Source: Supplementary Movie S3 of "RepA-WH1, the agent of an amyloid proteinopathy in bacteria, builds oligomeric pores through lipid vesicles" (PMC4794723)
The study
The authors work with RepA-WH1, an engineered bacterial protein that forms amyloid and is toxic to E. coli. They mix purified protein with artificial lipid vesicles, without cells, to test whether and how it affects membranes.

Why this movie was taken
It belongs to the single-vesicle dye assays, which compare RepA-WH1(A31V)-mCherry, with or without a His6 tag, with H6-mCherry. This movie has H6-mCherry, the His-tagged fluorescent protein without the RepA-WH1 part, used as the control. The round objects are giant unilamellar vesicles (GUVs), made of POPC:POPG (1:1) according to the matching figure, and filled with calcein. Green is calcein; a vesicle's green signal drops if the dye escapes, and bleaching by the laser can also lower it. Red is mCherry. Single view, confocal sections, one frame every 10 s, 81 frames (about 13 min if every acquired frame is in the file). No clock is printed; the time of protein addition relative to the first frame is not given. Scale bar 50 µm.

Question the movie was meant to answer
What happens over time to the calcein signal and to the vesicles in the presence of H6-mCherry?

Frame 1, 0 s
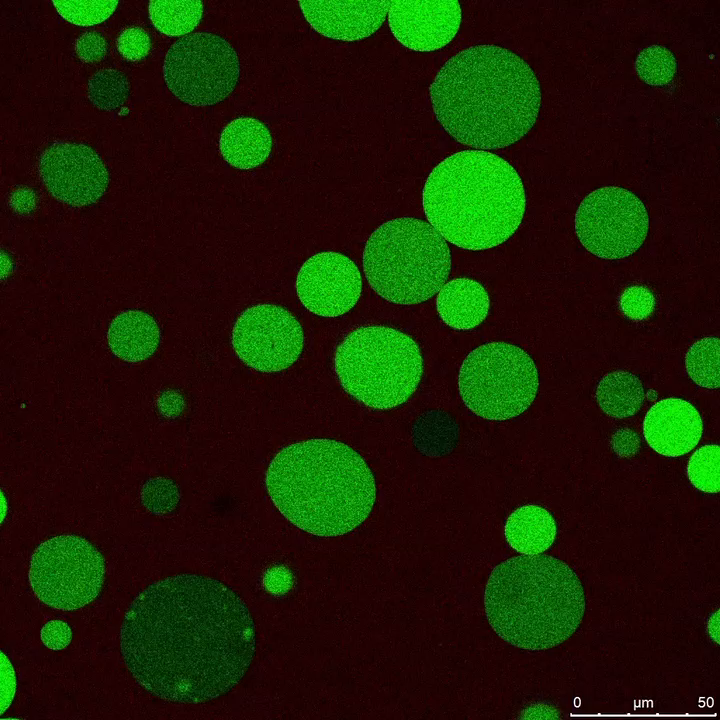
These giant vesicles are cell-free: each is a closed POPC:POPG membrane, probably a single bilayer, around a calcein solution. POPG makes the surface negatively charged, like the bacterial inner membrane. Calcein is small but highly charged, so an intact bilayer should hold it for far longer than this recording, whereas a pore or tear would let it run down its gradient into the bath. H6-mCherry lacks the amyloid-forming RepA-WH1 domain, so this control asks whether the tag, the fluorescent protein or imaging alone could empty or deform vesicles.

At the first frame most vesicles are sealed enough to keep calcein, which fills their lumens evenly and ends sharply at the membrane, with little outside. H6-mCherry gives only a faint, diffuse signal in the bath, and no rim shows it concentrating on membranes. Calcein content already varies widely, even between touching neighbours, probably from uneven loading during formation, though earlier leakage could also explain the dimmest. One large, dim vesicle carries brighter specks, probably smaller vesicles inside or attached to it. Most vesicles are round; a few are oval or blunted, suggesting slack membrane or contact. Each vesicle must therefore be compared with its own starting signal, and gradual dimming shared by all would point to bleaching.

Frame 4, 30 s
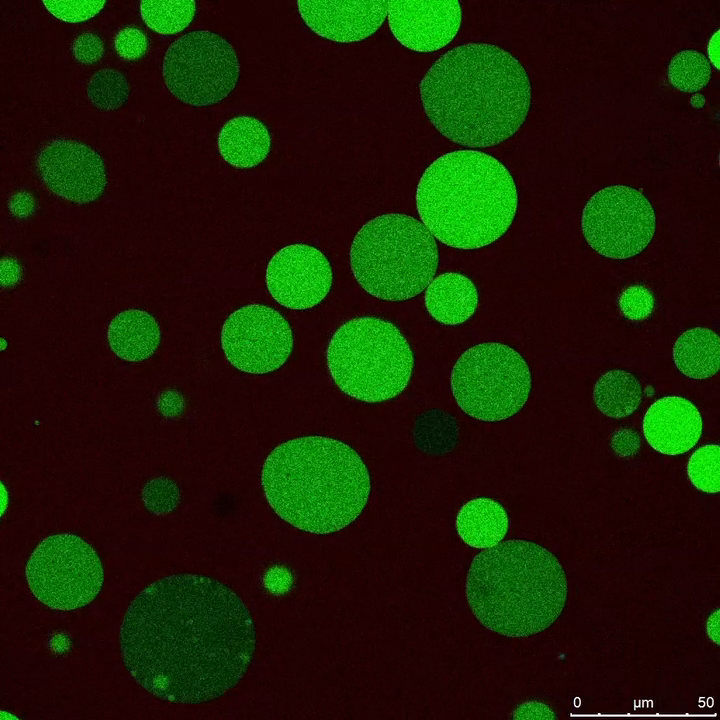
The vesicles remain closed through the first 30 s: each one that can be followed keeps roughly its own calcein level, with no sudden emptying and no halo of escaped dye. Bright and dim vesicles in contact do not even out, so touching has not opened a passage between their lumens. H6-mCherry still shows no rim on any membrane, so nothing suggests that it is binding or disturbing the bilayer.

What changes is position. Some vesicles travel several micrometres, most abruptly in the last 10 s, when a touching pair shifts together, while the large dim vesicle stays put. This unequal motion points to weak local flow, with some vesicles probably resting on the glass, rather than stage drift. The oval vesicles change outline slightly, as slack membranes do. The specks in the large dim vesicle rearrange near its edge, which fits small enclosed vesicles. A small vesicle near the lower edge shows a shrinking, fading section, most likely because it is leaving the focal plane rather than leaking.

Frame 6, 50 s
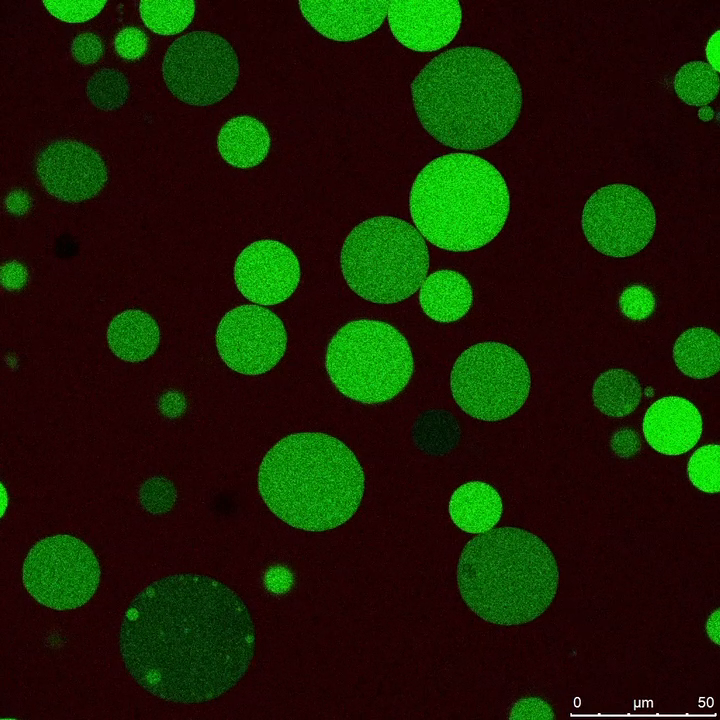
The membranes still hold their calcein at 50 s. No trackable vesicle empties, and H6-mCherry still forms no rim. Weak flow, probably, carries the central chain of touching vesicles a few micrometres as a group, suggesting adhesion or simply shared flow. A bright vesicle left of it travels about 10 µm, mostly in the last 10 s, and comes to rest against a neighbour. The two keep separate outlines and calcein levels, so they touch without fusing.

A small dark disc appears at the left, resembling the one already present left of the big oval vesicle. Both are darker than the bath, so they are probably vesicles with little calcein that also exclude H6-mCherry. If so, the protein is not freely crossing even these membranes; whether they were never loaded or leaked earlier is unknown. The new one probably entered the focal plane, since no loaded vesicle was seen emptying there. The small vesicle beside the large dim one has nearly vanished while blurring, which still fits leaving focus.

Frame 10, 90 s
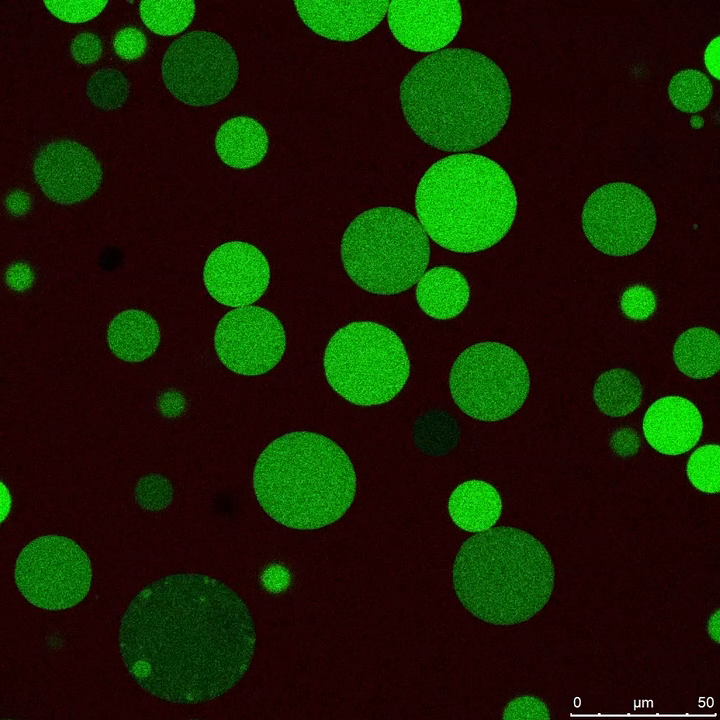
The membranes keep holding their calcein to 90 s. No traceable vesicle dims distinctly relative to its neighbours, and H6-mCherry still forms no rim.

Touching vesicles roll or slide past one another. The bright vesicle of the left-hand pair, which I described as coming to rest, instead travels about 10 µm around its neighbour while staying in contact. In the central chain, the large dim vesicle and the bright one below it shift in opposite directions. These contacts are therefore mobile, perhaps weak adhesion or simple crowding, with no sign of fusion or dye exchange.

The small dark disc drifts steadily about 16 µm the other way, so no single uniform flow explains the motion. It remains darker than the bath throughout, supporting an intact vesicle that excludes H6-mCherry.

Inside the large dim vesicle, specks move and leave focus while its outline stays put, as mobile enclosed vesicles would. The big oval vesicle rounds slightly without losing dye, probably by reorienting or by slack-membrane fluctuation.

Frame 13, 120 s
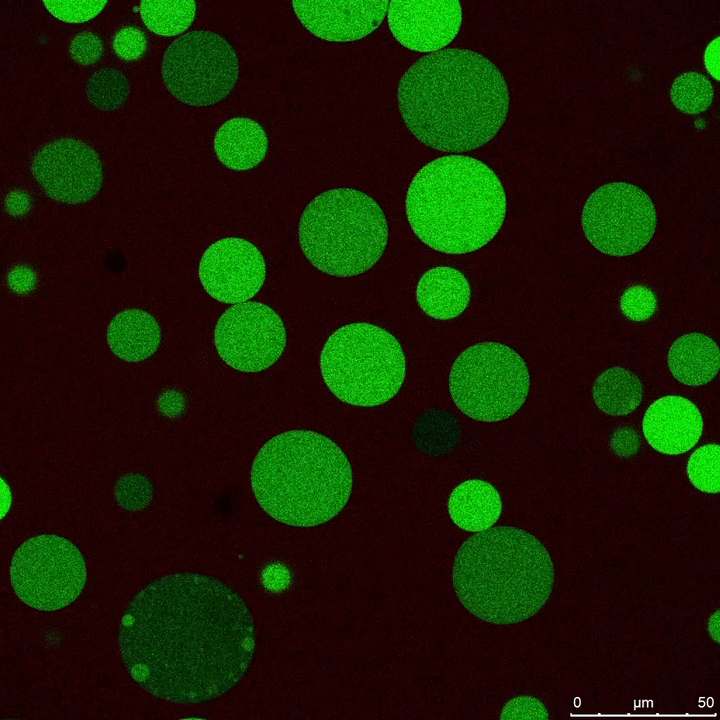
The contacts between vesicles turn out to be reversible. The dimmer vesicle at the side of the central chain first shifts together with the large bright one, loosening its contact with the small bright one, which stays put. In the last 10 s it pulls away from the large bright vesicle too, moving about 11 µm. Both stay sharply bounded at their own calcein levels, with no visible tether or escaping dye, so touching left neither a shared lumen nor a detectable leak. Any adhesion was weak enough for flow, probably, to break. A small dim vesicle also jumps about 7 µm in the same direction in that step, while others barely move, again suggesting local flow.

The bodies at the edge of the speckled vesicle now resolve as small discs with more calcein than their host, which supports separately sealed vesicles, enclosed or attached.

No followed vesicle empties, and H6-mCherry still forms no rim. A tiny vesicle at the right shrinks and blurs, probably leaving focus.

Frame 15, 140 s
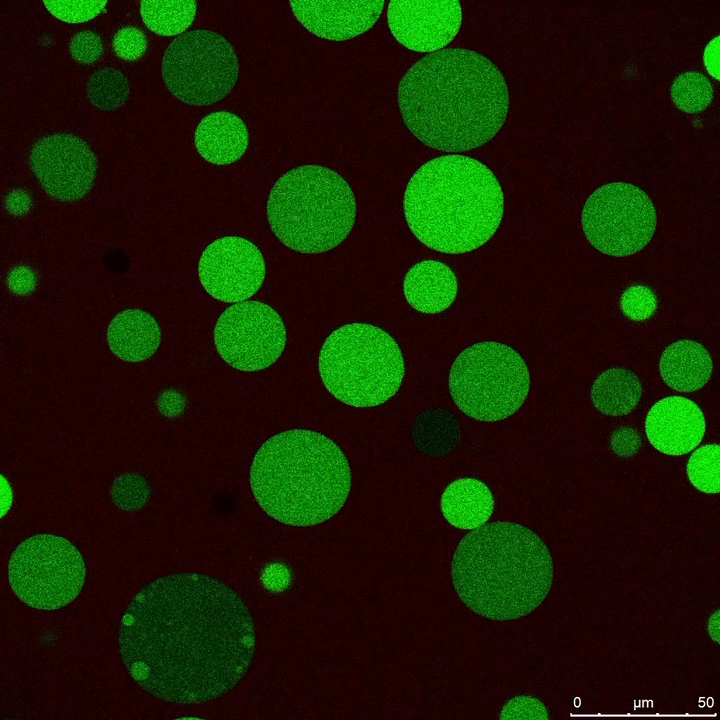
The membranes stay sealed to 140 s, while the vesicles move in separate bursts. The dimmer vesicle that broke from the central chain travels another 14 µm or so in the first 10 s, then halts in open bath, touching no neighbour. The small bright vesicle above it does the reverse, staying still and then jumping about 7 µm. A steady flow shared by both would not give such staggered steps. Intermittent local flow is likely, perhaps with weak, breakable sticking to the glass.

The vesicles that move fastest keep sharp edges and their own calcein levels, so these displacements cause no detectable leak. In the lower pair, the small bright vesicle shifts along its larger partner without exchanging dye, and the oval vesicle at the left reshapes without emptying, which fits slack membrane. More small bodies come into view at the rim of the speckled vesicle, whose outline stays fixed. H6-mCherry still forms no rim on any membrane.

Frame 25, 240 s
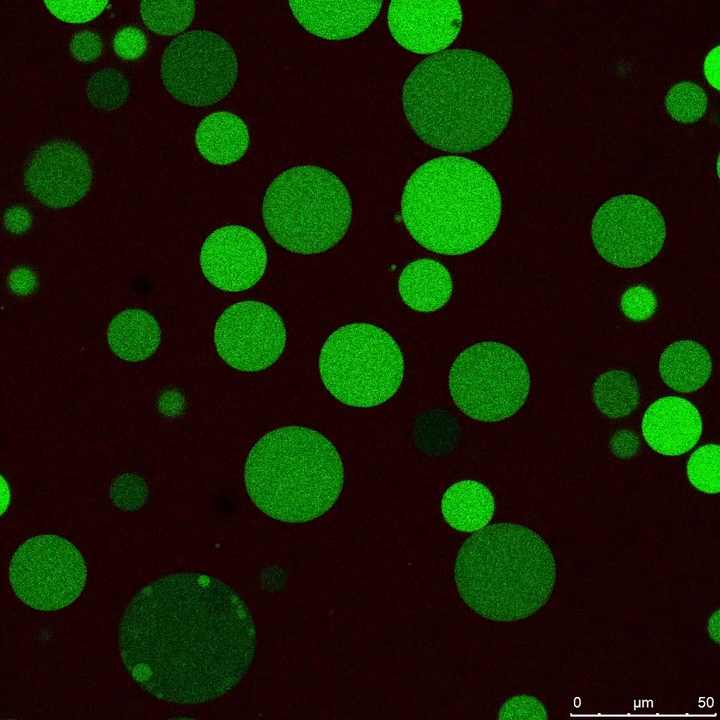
Two vesicles now lose calcein, the first leaks in this control. Both hold most of their signal to 220 s. The small bright vesicle beside the speckled one then falls to about a sixth of that level in 20 s, fading in place at nearly constant width. A vesicle at the upper edge drops by more than a third, evenly across its lumen, with its outline and width unchanged. Such abrupt, selective losses do not fit bleaching. A section leaving focus should shrink and blur as it fades, so even the soft-edged small vesicle has more likely leaked. Both membranes have probably opened pores without bursting, and the loss is still under way.

H6-mCherry forms no rim on either, so rare spontaneous failure, from tension or membrane defects, is as plausible as a protein effect.

The other trackable vesicles keep their calcein. The left-hand pair separates by 190 s without leaking, and the dark disc drifts about 11 µm, still excluding H6-mCherry. Tiny calcein-bearing bodies settle near the two bright central vesicles, probably small vesicles or lipid fragments of unknown origin.

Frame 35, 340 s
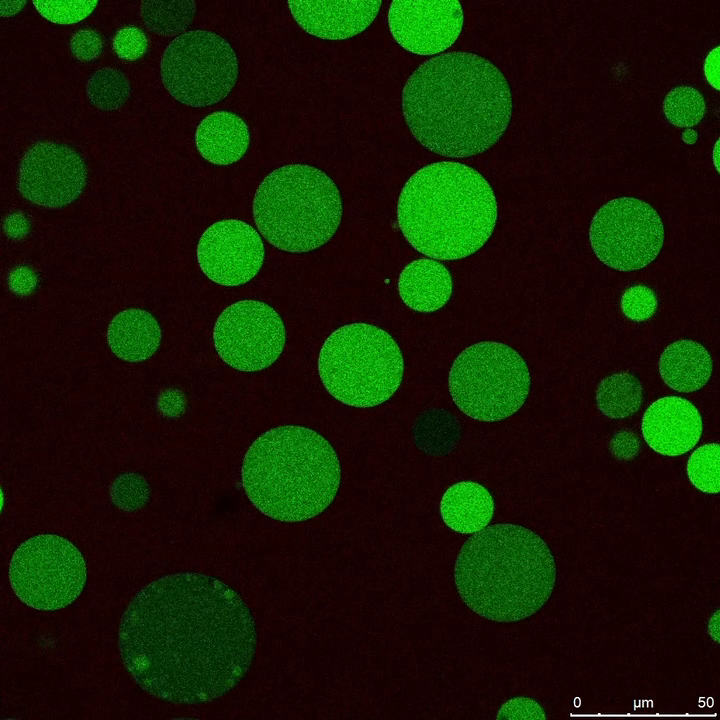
The leaking membranes pass calcein first and, in the small vesicle, apparently H6-mCherry later. The small vesicle beside the speckled one is empty of calcein by about 260 s and shows as a disc darker than the bath. That disc then fades in place, reaching about nine-tenths of the bath's H6-mCherry signal by 340 s, so the protein has probably diffused in through openings wide enough for it.

The vesicle at the upper edge leaks in bursts. It falls to about 40% of its 220 s calcein by 250 s, then barely changes until about 290 s, and later loses more, reaching a quarter by 340 s. Its pores therefore probably close or narrow for a while and reopen, and its width stays unchanged throughout.

A third leak probably starts after 310 s in a vesicle cut by the upper left corner, which loses about a quarter of its calcein by 330 s and goes on dimming.

Other trackable vesicles show no comparable drop, and H6-mCherry forms no rim. By 260 s a dimmer vesicle at centre-left moves against its brighter neighbour without sharing dye.

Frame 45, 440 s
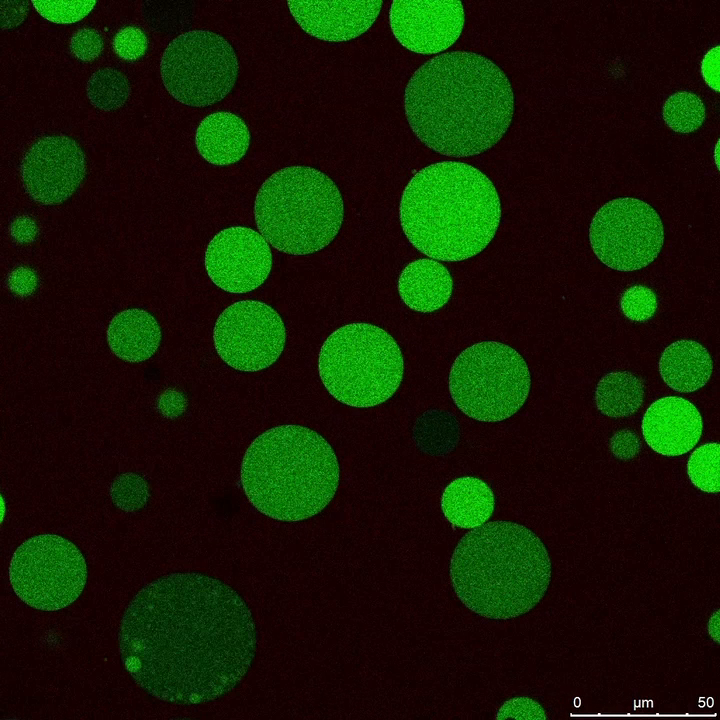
The vesicle at the upper edge finishes emptying: after its pause its calcein falls steadily from 340 s, is under a tenth of its pre-leak level by about 400 s, and leaves a nearly dark disc of unchanged width. The membrane evidently stays closed around its lumen while its reopened pores persist, which is sustained permeability rather than bursting.

H6-mCherry (about 28 kDa) now begins to follow. The emptied lumen carries nearly half the bath's protein signal, against about a quarter in a sealed dim vesicle, so protein is probably entering, much more slowly than calcein (about 0.6 kDa) left. The small vesicle beside the speckled one, empty since about 260 s, has become indistinguishable from the bath, as a filled lumen would be.

The vesicle at the upper left corner keeps losing calcein, reaching about 40% of its 310 s level, while its visible part grows.

The rest of the traceable population holds its dye, and no rim of H6-mCherry appears. The centre-left bright vesicle slides about 4 µm along its neighbour without detectable loss.

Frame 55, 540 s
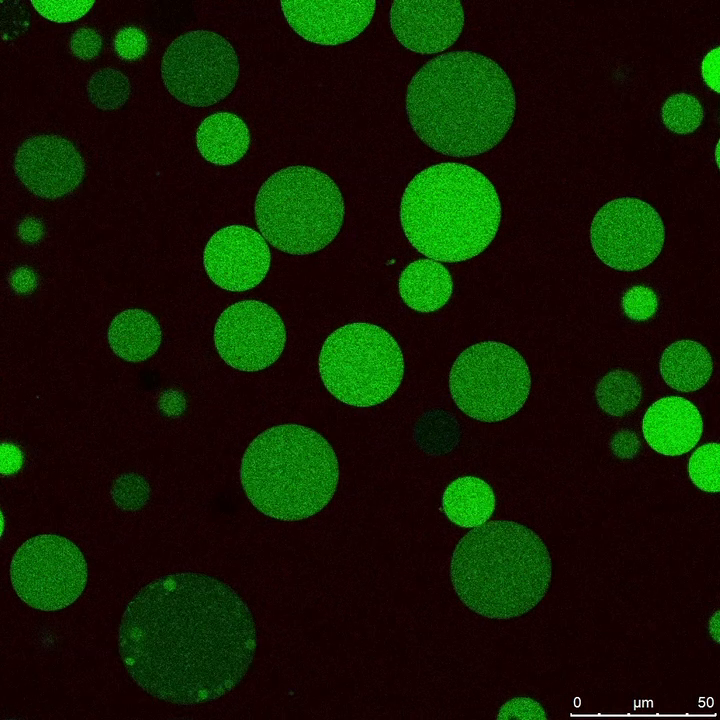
A second vesicle at the upper edge, just above the large dim member of the central chain, now loses calcein. It holds its bright signal to 520 s, then loses about 40% by 540 s, to roughly its dim neighbour's level, evenly across the lumen, with its sharp outline and width unchanged. So abrupt a loss in one vesicle means its membrane has probably opened a pore or defect without bursting; bleaching would dim the others too. H6-mCherry forms no rim there, so rare spontaneous failure, from tension or illumination stress, remains plausible.

The vesicle at the upper left corner dims continuously, to well under half its 440 s level, yet small bodies at its margin stay bright. Its own membrane is therefore leaking while these bodies, probably enclosed vesicles, remain separately sealed. In the first leaker at the upper edge, H6-mCherry rises to almost 60% of the bath, which supports slow protein entry.

Most other traceable vesicles keep their dye. The bodies in the large speckled vesicle move around just inside its fixed edge, strengthening the case that they are enclosed. A bright vesicle drifts in at the left, then retreats still loaded.

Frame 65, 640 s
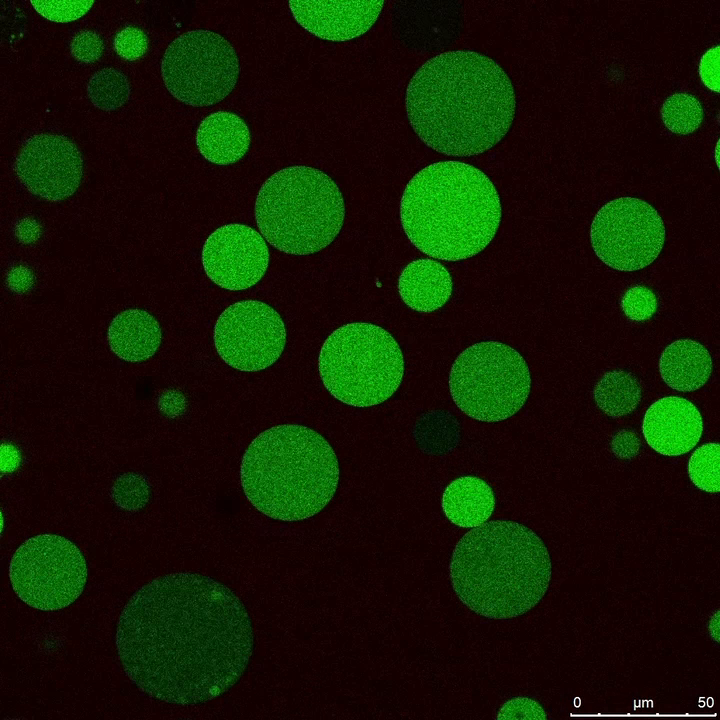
The second leaking vesicle at the upper edge, about 25 µm wide, empties almost completely. It loses about 30% of its remaining calcein every 10 s to 570 s, is faint by 590 s and then fades more slowly, leaving a dark disc that keeps its width. This near-exponential fall is what diffusion through lasting openings would give. Its early rate resembles the first leaker's initial drop, so it empties sooner overall because it does not pause. A larger vesicle draining at the same fractional rate probably has more total pore area.

Its lumen is still much darker than the bath at 640 s, but its H6-mCherry signal has risen slightly since 590 s. The first leaker reaches about two-thirds of the bath. Protein thus follows calcein slowly, as larger molecules would through narrow or shrinking pores.

The vesicle at the upper left corner also becomes almost empty around its bright inner bodies. Failure does not spread: the dim vesicle touching the second leaker and a nearby bright one keep their calcein, as do the other traceable vesicles. H6-mCherry still forms no rim.

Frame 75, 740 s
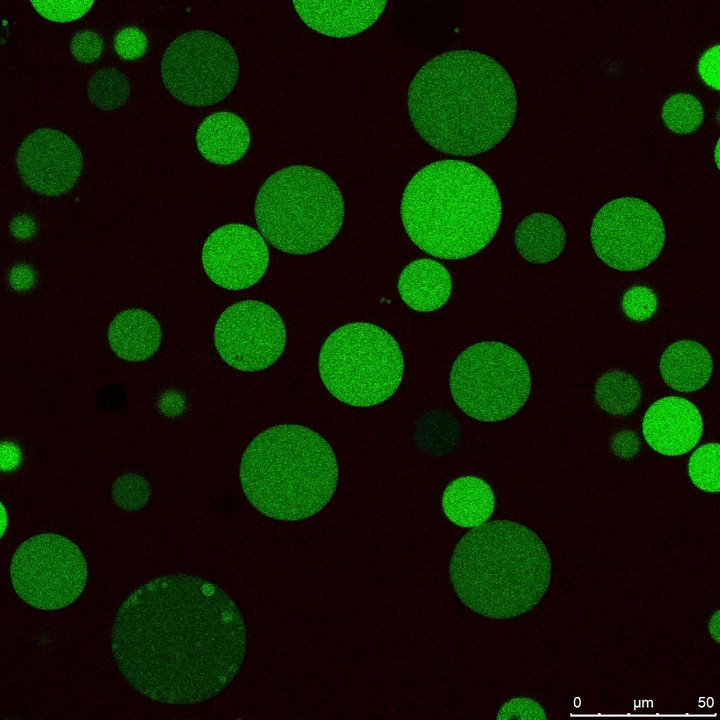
The second leaker at the upper edge loses its last faint calcein, while H6-mCherry slowly enters it. About 200 s after its drop began its lumen is still darker than the bath, but it has risen from about 46% to 57% of the bath's protein signal. The first leaker reaches about 80%, whereas a sealed dim vesicle stays near 25%. Both membranes therefore remain open to a protein of about 28 kDa, which crosses far more slowly than calcein, so their pores restrict large molecules without excluding them.

No new leak appears: the other traceable vesicles keep their dye, and H6-mCherry still forms no rim.

A dim vesicle not seen before comes into view between the bright central vesicle and its right-hand neighbour by 710 s, travelling about 10 µm in 30 s. Its section widens as its edge sharpens and signal rises, so it is probably moving into the focal plane. The leakers, by contrast, dimmed at constant width, which supports true dye loss.

The small dark disc moves about 12 µm, still excluding H6-mCherry. The large speckled vesicle shifts about 2 µm with its dye retained.

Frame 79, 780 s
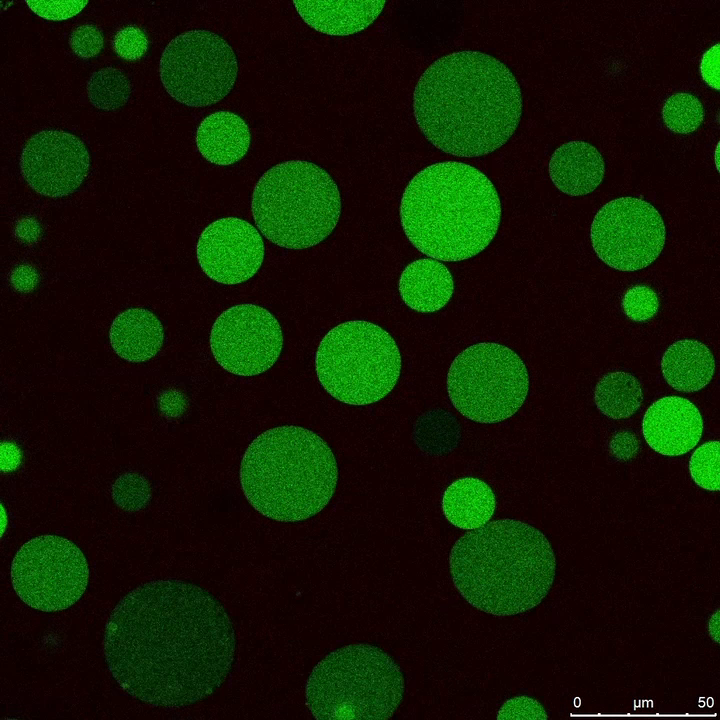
Most of the population keeps its calcein barrier at 780 s, although local flow carries several vesicles faster. The dim vesicle at the right-hand side of the chain speeds up from about 4 to 9 µm per frame and travels about 27 µm, yet keeps its sharp edge and dye, so transport alone does not open its membrane. A vesicle entering at the lower edge from 760 s holds calcein and a brighter small body, probably another vesicle enclosed within or overlying it.

The large speckled vesicle moves almost 4 µm and its calcein dips about 7%, mostly in the last 10 s, which may be the start of a leak. The H6-mCherry bath also starts to dim at 780 s, most on the left side, so protein-poor solution may be arriving with the flow.

The small dark disc loses contrast by 770 s and is then no longer seen, probably through loss of focus. The first leaker is now hard to tell from the bath, as slow filling with H6-mCherry predicts; the second is still darker. The larger vesicle of the lower pair becomes slightly oval without emptying. H6-mCherry still forms no rim.

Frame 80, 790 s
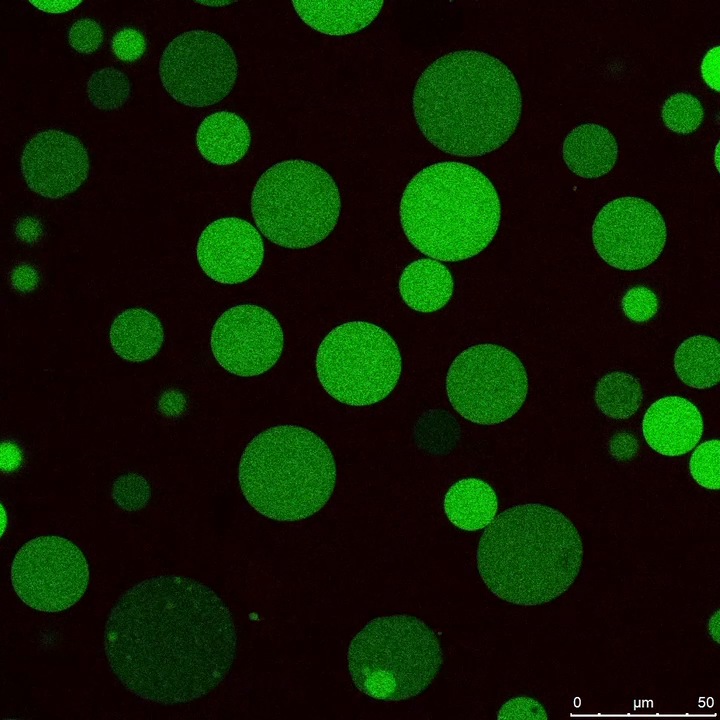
The large speckled vesicle loses more calcein, another 14% or so in 10 s, while its outline and width barely change and its inner bodies stay bright. Other dim vesicles hold their level, so its membrane has probably begun to leak while the enclosed bodies remain sealed.

At the same time the H6-mCherry bath drops by about a tenth in one frame, but the two leakers at the upper edge keep their internal protein signal. Bleaching would dim both sides, so protein-poor solution is probably washing in with the flow.

That flow also pushes some vesicles hard. The vesicle that entered at the lower edge moves furthest, about 18 µm in one step, and its bright body travels with it, now resolved as a sharp disc with smaller ones beside it. This supports a sealed vesicle enclosed in its host. The host's outline is blunted, as slack membrane would allow, yet it holds its dye.

In the lower pair, the larger vesicle swings about 10 µm around its bright partner without sharing dye, and the smaller one may be held to the glass. H6-mCherry still forms no rim.

